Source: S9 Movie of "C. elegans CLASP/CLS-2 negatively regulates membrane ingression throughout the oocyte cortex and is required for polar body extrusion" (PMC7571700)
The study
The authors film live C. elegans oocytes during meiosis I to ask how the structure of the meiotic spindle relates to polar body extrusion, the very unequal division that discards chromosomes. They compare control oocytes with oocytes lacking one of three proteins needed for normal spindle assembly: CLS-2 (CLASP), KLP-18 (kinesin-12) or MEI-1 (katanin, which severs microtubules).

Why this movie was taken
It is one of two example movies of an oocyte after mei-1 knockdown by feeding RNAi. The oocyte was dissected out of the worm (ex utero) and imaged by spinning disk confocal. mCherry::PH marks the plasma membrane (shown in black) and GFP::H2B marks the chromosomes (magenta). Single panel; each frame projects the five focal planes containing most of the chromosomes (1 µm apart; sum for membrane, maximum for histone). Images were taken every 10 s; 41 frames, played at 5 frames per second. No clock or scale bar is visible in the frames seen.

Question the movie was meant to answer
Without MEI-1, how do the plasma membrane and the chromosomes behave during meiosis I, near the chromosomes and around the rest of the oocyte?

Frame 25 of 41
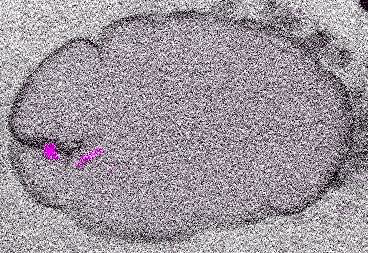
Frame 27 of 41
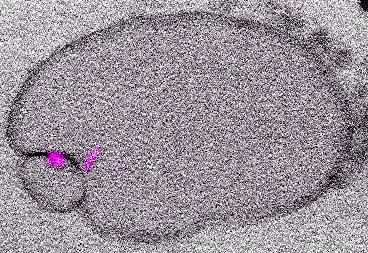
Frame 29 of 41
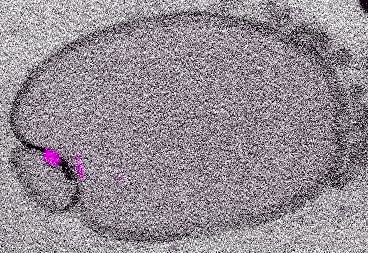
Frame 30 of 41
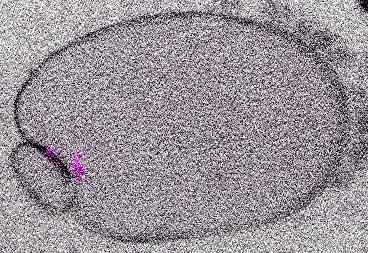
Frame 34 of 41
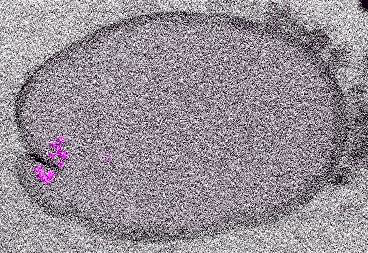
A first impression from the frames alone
The furrows relax in order, and those nearer the chromosomes last longer. Seen: most distant furrows are smooth by about frames 28-29 while the pocket is still almost fully outlined. The furrow opposite the ingression collapses to a notch between frames 30 and 31. The ingression beside the chromosomes, begun near frame 14, remains as a stub to frame 35. The pocket's two walls therefore differ greatly in lifetime, and a single uniform ring would be expected to relax more evenly. Inference: chromatin or spindle signals probably maintain contractility locally, with persistence falling with distance, so the far wall may be a global furrow captured or prolonged by the ring. This adds kinetic evidence to the one-ring-or-two question.

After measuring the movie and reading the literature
Failed polar body pocket reopens one side first
In worm eggs lacking the microtubule-cutting protein katanin, a failed polar body pocket reopened on one side first in both eggs filmed with a membrane marker, after the other surface folds had smoothed out; the fold lying by the chromosomes went last, but whether the chromosomes cause this was not tested.

What is missing comes first. No movie here shows myosin and membrane in one oocyte, and nothing moves or removes the chromosomes, so the cause is untested. What follows is about order.

When an oocyte without katanin tries to throw off its first polar body, its surface puckers while a wide ring closes around the chromosomes. In this oocyte the ring pinched a lobe almost shut and then let go. Distant folds were gone by about frame 27. The far wall stood 15 standard deviations above cytoplasm at frames 28-29, 5.7 at 30 and at background by 32; the wall beside the chromosomes stayed above 20 until frame 35.

The sharp timing is weak. The authors picked five planes by hand at each time point, and much of the chromatin drops out of view just as the far wall fades. The wall is still missing when the chromatin returns, so the order holds but its end is only bracketed within frames 30-34.

Two parts repeat. Distant folds go before the spindle-associated furrow in 3 of 3 other membrane movies. The second mei-1 pocket also opens at one end first, with a stub left by the chromosomes, making 2 of 2. That second case is seen by eye, leads by 10-20 s, and the wall score does not separate the ends (z 16 and 15).

The explanations fare unevenly. A graded rule of persistence with distance is not supported: correlations are weakly negative and not significant in three movies, and a deep control furrow 113 pixels away lasted 16 frames. My own first idea, that the later and weaker side opens first, fits this oocyte but fails in the second, where the first and darker wall opened first. A short-range influence near the chromosomes survives, but so does the reverse, that a surviving fold holds the chromosomes.

Nor need one ring relax evenly. In 2 of 2 mei-1 myosin movies the ring is connected yet brighter on one side, and one-sided rings are known in the zygote. I favour one uneven ring failing one side first.

The paper already holds most of this. S6 Fig appears to print this oocyte, with pocket, single stub and smooth surface; the text reports pinching then regression in 3 of 11, and cortical myosin lost as global furrowing ends. The nearest other work describes rings collapsing to one furrow that regresses in other mutants. Only the side that opens first goes unremarked, in two oocytes.

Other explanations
1. Local signal from chromosomes or spindle prolongs the adjacent side of the ring (about 25%). For: the side by the chromosomes went last in 2 of 2 mei-1 pockets; sparse stills in S6 Fig show, by eye, a late single stub against the chromosomes in about 4 of 6 failing two-furrow rows including this oocyte. Against or untested: in S10 the wall scores do not separate the two ends at frame 37 (upper z 16, lower 15) and chromatin is only 5 against 13 px away; chromatin may instead be held by the surviving fold.
2. A graded rule, persistence falling with distance, over all furrows (about 5%). Life against distance: Spearman -0.16 (S9, n=8, p=0.70), -0.25 (S3, n=12, p=0.43), -0.32 (S10, n=15, p=0.24, blobs contaminated); all weakly negative, none significant. Life against depth: 0.87, 0.95, 0.41 (not significant in S10); partly built into a threshold measure. In control S3 a 49-px furrow 113 px from chromatin lasts 16 frames, against 2 frames for a 9-px notch at 86 px.
3. Far wall is a captured global furrow (about 12%). For: it starts at a notch about frames 20-23 with the others. Against: it closes a pocket with the near wall, and mei-1 furrows are known to be widely spaced.
4. Plane selection alone (about 8%). For: coincides with chromatin loss in frames 30-33; S10 chromatin area also drops 433 to 251 at frames 35-36. Against: near wall strong in the same planes; far wall still absent at 34-36.

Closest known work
PMC7571700 (source; opened): nearest. Same oocytes, same late regression, same sequence in S6 Fig; it does not compare the two sides or time them.
PMC10569601 (opened in passages): the ring is part of a larger contractile network; in klp-7, zyg-9 and cls-2 mutants it often distorts, collapses into one prominent furrow and ultimately regresses. Differs: other genes, no per-side timing in the passages read.
PMC12013513 (opened in passages): one-sided ingression of a single ring in the zygote, from spindle-independent signals. Differs: mitosis, ingression and not relaxation.
PMC10709429 and PMC3179692 (abstracts only): asymmetric closure from blocked cortical flow in embryos; chromosome-induced cortical actomyosin in mouse eggs. The source argues against a Ran cue in worms.
Left as new: only which side of a failing meiotic ring opens first, 2 of 2 oocytes.

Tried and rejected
A polar contour notch map jumped to debris and skipped the pocket; replaced by a ridge-depth kymograph that detects the obvious 50-px control furrow. My first reading that S10 opens as a whole was wrong: consecutive frames show the lower end opening first. 'Last in, first out' was rejected by S10. The S10 wall score does not resolve the two ends at frame 37, because in the shrunken lobe the segment also catches the outer membrane; that result rests on the eye. Myosin-to-chromatin distance was not used: saturation and debris. Searches for ordered relaxation of meiotic rings found none.

